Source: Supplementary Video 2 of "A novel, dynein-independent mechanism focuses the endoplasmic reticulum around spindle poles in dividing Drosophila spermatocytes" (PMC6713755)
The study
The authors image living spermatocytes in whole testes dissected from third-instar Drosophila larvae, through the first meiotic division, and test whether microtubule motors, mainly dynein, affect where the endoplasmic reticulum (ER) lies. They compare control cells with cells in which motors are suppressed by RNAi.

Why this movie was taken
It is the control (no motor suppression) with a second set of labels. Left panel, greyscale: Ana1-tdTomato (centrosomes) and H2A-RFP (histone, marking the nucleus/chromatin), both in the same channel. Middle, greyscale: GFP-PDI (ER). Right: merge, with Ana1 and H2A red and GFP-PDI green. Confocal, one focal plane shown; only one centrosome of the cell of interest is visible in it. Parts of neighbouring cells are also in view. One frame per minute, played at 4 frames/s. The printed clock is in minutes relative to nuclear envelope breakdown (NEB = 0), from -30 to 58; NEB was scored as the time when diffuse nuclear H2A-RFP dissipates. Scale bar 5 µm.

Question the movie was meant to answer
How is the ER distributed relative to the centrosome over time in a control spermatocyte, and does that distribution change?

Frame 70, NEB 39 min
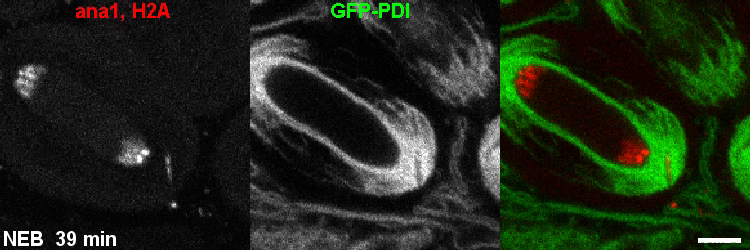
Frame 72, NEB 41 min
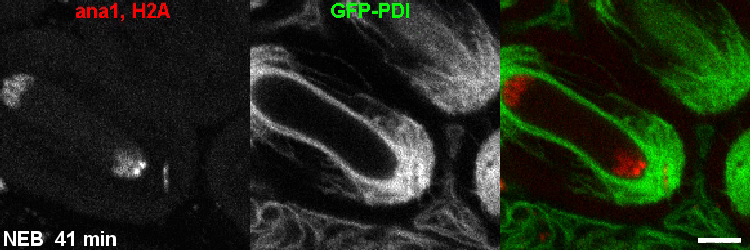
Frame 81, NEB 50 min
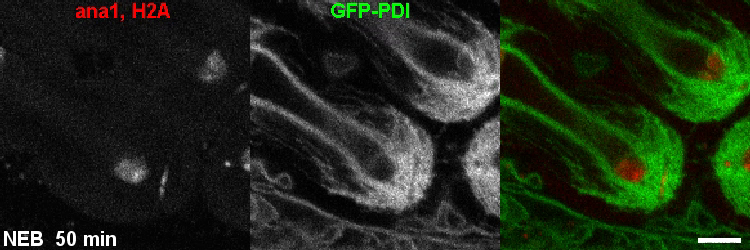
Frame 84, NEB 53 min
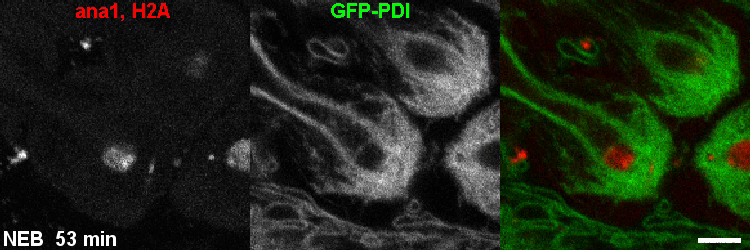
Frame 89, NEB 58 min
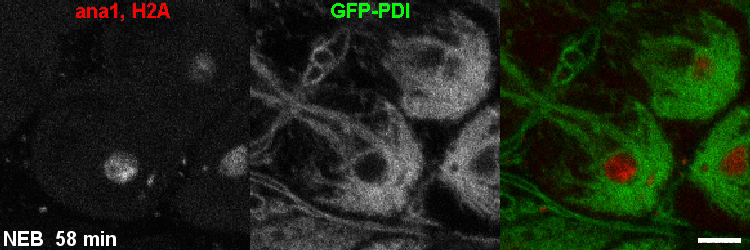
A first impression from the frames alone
The daughter nucleus seems to be partitioned off from the existing membrane shell by a late septum on its midzone side. Seen: throughout anaphase the chromatin sits at the end of a channel already lined by PDI on its pole side and flanks. PDI strands then cross only the midzone side, from about 48 to 55 min, leaving a rounded PDI-poor pocket holding H2A. A thin PDI line also closes off a small oval beside chromatin in the upper neighbour at 50 min. Inference: much of the new envelope could be inherited from the spindle shell, with new closure needed mainly on one face, unlike coating of exposed chromatin from all sides. The plane was shifting, so curved walls could mimic a septum.

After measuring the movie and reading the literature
A late cross-wall closes off a daughter nucleus
In a dividing fly sperm-precursor cell, separated chromosomes sit at the end of a membrane-lined tube, and about 16 minutes after they part a thin membrane wall appears across the tube on the side facing the cell middle, leaving them in a round pocket.

What cannot be tested comes first. These are single-plane movies with ER-lumen markers, so they cannot say where the membrane of the new nuclear envelope comes from, nor whether the pocket is sealed.

Fly primary spermatocytes keep a layered ER shell around the spindle through division (established). The reader saw a late septum on the midzone side of the chromatin. In the central cell's lower daughter that is real. A thin-ridge score stays at 0.8-5.2 in all 15 frames from t33 to t47, then reaches 16-58 in all 11 from t48 to t58. The line lies at the chromatin edge with open dark channel beyond it, and the chromatin ends in a round pocket. The field dims while the line brightens, and nothing is repeated or saturated. The blur at t50 is what a grazing wall looks like; the other frames do not look like that.

Replication is thin. Video 1, with another ER label, shows a septum in its right daughter that beats the noise control in one frame, t46 (44 against at most 29), and not at t44 or t48; its left daughter does not beat it. The upper neighbour's line at t50 is no stronger than false positives from its own shell, although an oval is visible by eye. So: one clear daughter, one single-frame repeat, two suggestive. The dynein RNAi movies stop before anaphase.

The simplest reading is closure of the daughter envelope across the end of a persisting channel. The stronger idea, that pole and flank shell are inherited and only one face is built, is not supported over its rival. ER comes close to the pole side by about t37, some 11 minutes before the septum, but is clearly separated from chromatin at t34-t36, and pole-side PDI tightens by another 2-3 px at t46-t48, just as the septum appears. That is near resolution, but it is what all-round assembly would give. Lamin is also reported lost near the poles before metaphase.

The source paper does not discuss this in the passages read. Its main figures stop by metaphase, NEB or spindle collapse, and its supplementary anaphase panels show open channels. The principle is known: neuroblasts seal a persisting nuclear boundary at the central-spindle ends, and in this cell type lamin and Nup107 return to sister nuclei at telophase I. What is left is a live, timed view of the septum in male meiosis, in one clear daughter. Smyth 2015 filmed a similar series whose figure I could not view.

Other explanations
(a) New envelope assembled around ALL faces of chromatin at about t46-t48, inside the shell, seen as a line only where there is no bright ER behind it. As the membrane source this is at least as likely as inheritance, about 0.5. For: pole-side tightening coincides with the septum. Against: 2-3 px is near resolution, H2A shape also changes, no separate pole rim is resolved.
(b) Tilted or curved shell wall entering a shifting plane, about 0.15. For: t50 haze; a grazing shell scores 11-28 in the upper neighbour. Against: in the central cell t49 and t51-t58 show a narrow line, open channel beyond it, steady position relative to H2A. For the upper neighbour and the Video 1 left daughter this rival is NOT excluded.
(c) Pinching of the channel by the furrow, about 0.05: the channel is still wide beyond the line at t49.
(d) Stray ER tubule, about 0.05: would not persist and become a round boundary.
(e) Bleaching, saturation, splicing: rejected.

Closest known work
PMC8491657 (opened), Roubinet 2021, nearest: in Drosophila neuroblasts a nuclear boundary persists through mitosis; membranes elongate at both ends of the central spindle and seal two nuclei. Same: persisting shell, late closure at central-spindle ends. Differs: mitotic, asymmetric, with membrane/INM markers, EM and perturbations. LEFT AS NEW: a live view of a midzone-side ER septum in male meiosis I, with timing, in one clear daughter.
PMC5004606 (opened), Hayashi 2016: same cell type and GFP-PDI; Lam stays on the NE-derived spindle envelope, is lost at the poles before metaphase, and returns with Nup107 to sister nuclei at telophase I. No septum in passages read; figures not viewable.
PMC4786128 (opened): fixed spermatocytes, lamina discontinuous around chromatin at mid telophase I, continuous late.
PMC4554919 (opened), Smyth 2015: live GFP-Sec61a/H2A through meiosis I; passages cover polar ER; its Fig. 2b, not viewed, could show the event.
PMC8870657 (opened): review, fenestrated envelope and parafusorial layers persist.
PMC6286407, PMC11835388 (abstracts only): general envelope re-formation.

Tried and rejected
Tubulin exclusion in Video 1 as a sealing test: a tubulin-poor zone precedes any visible KDEL septum in the right daughter, so it cannot time closure. Polar map for a separate pole-side rim: hidden by bright shell. First H2A segmentation was patchy at t40-t46; re-done with three thresholds and larger masks. Upper neighbour and Video 1 left daughter as independent repeats: dropped, since their scores do not clearly exceed grazing-wall or null values. Earlier wording that ER touched pole and flanks throughout anaphase: withdrawn. Dhc64C movies do not reach anaphase. The central cell's other daughter leaves the field.

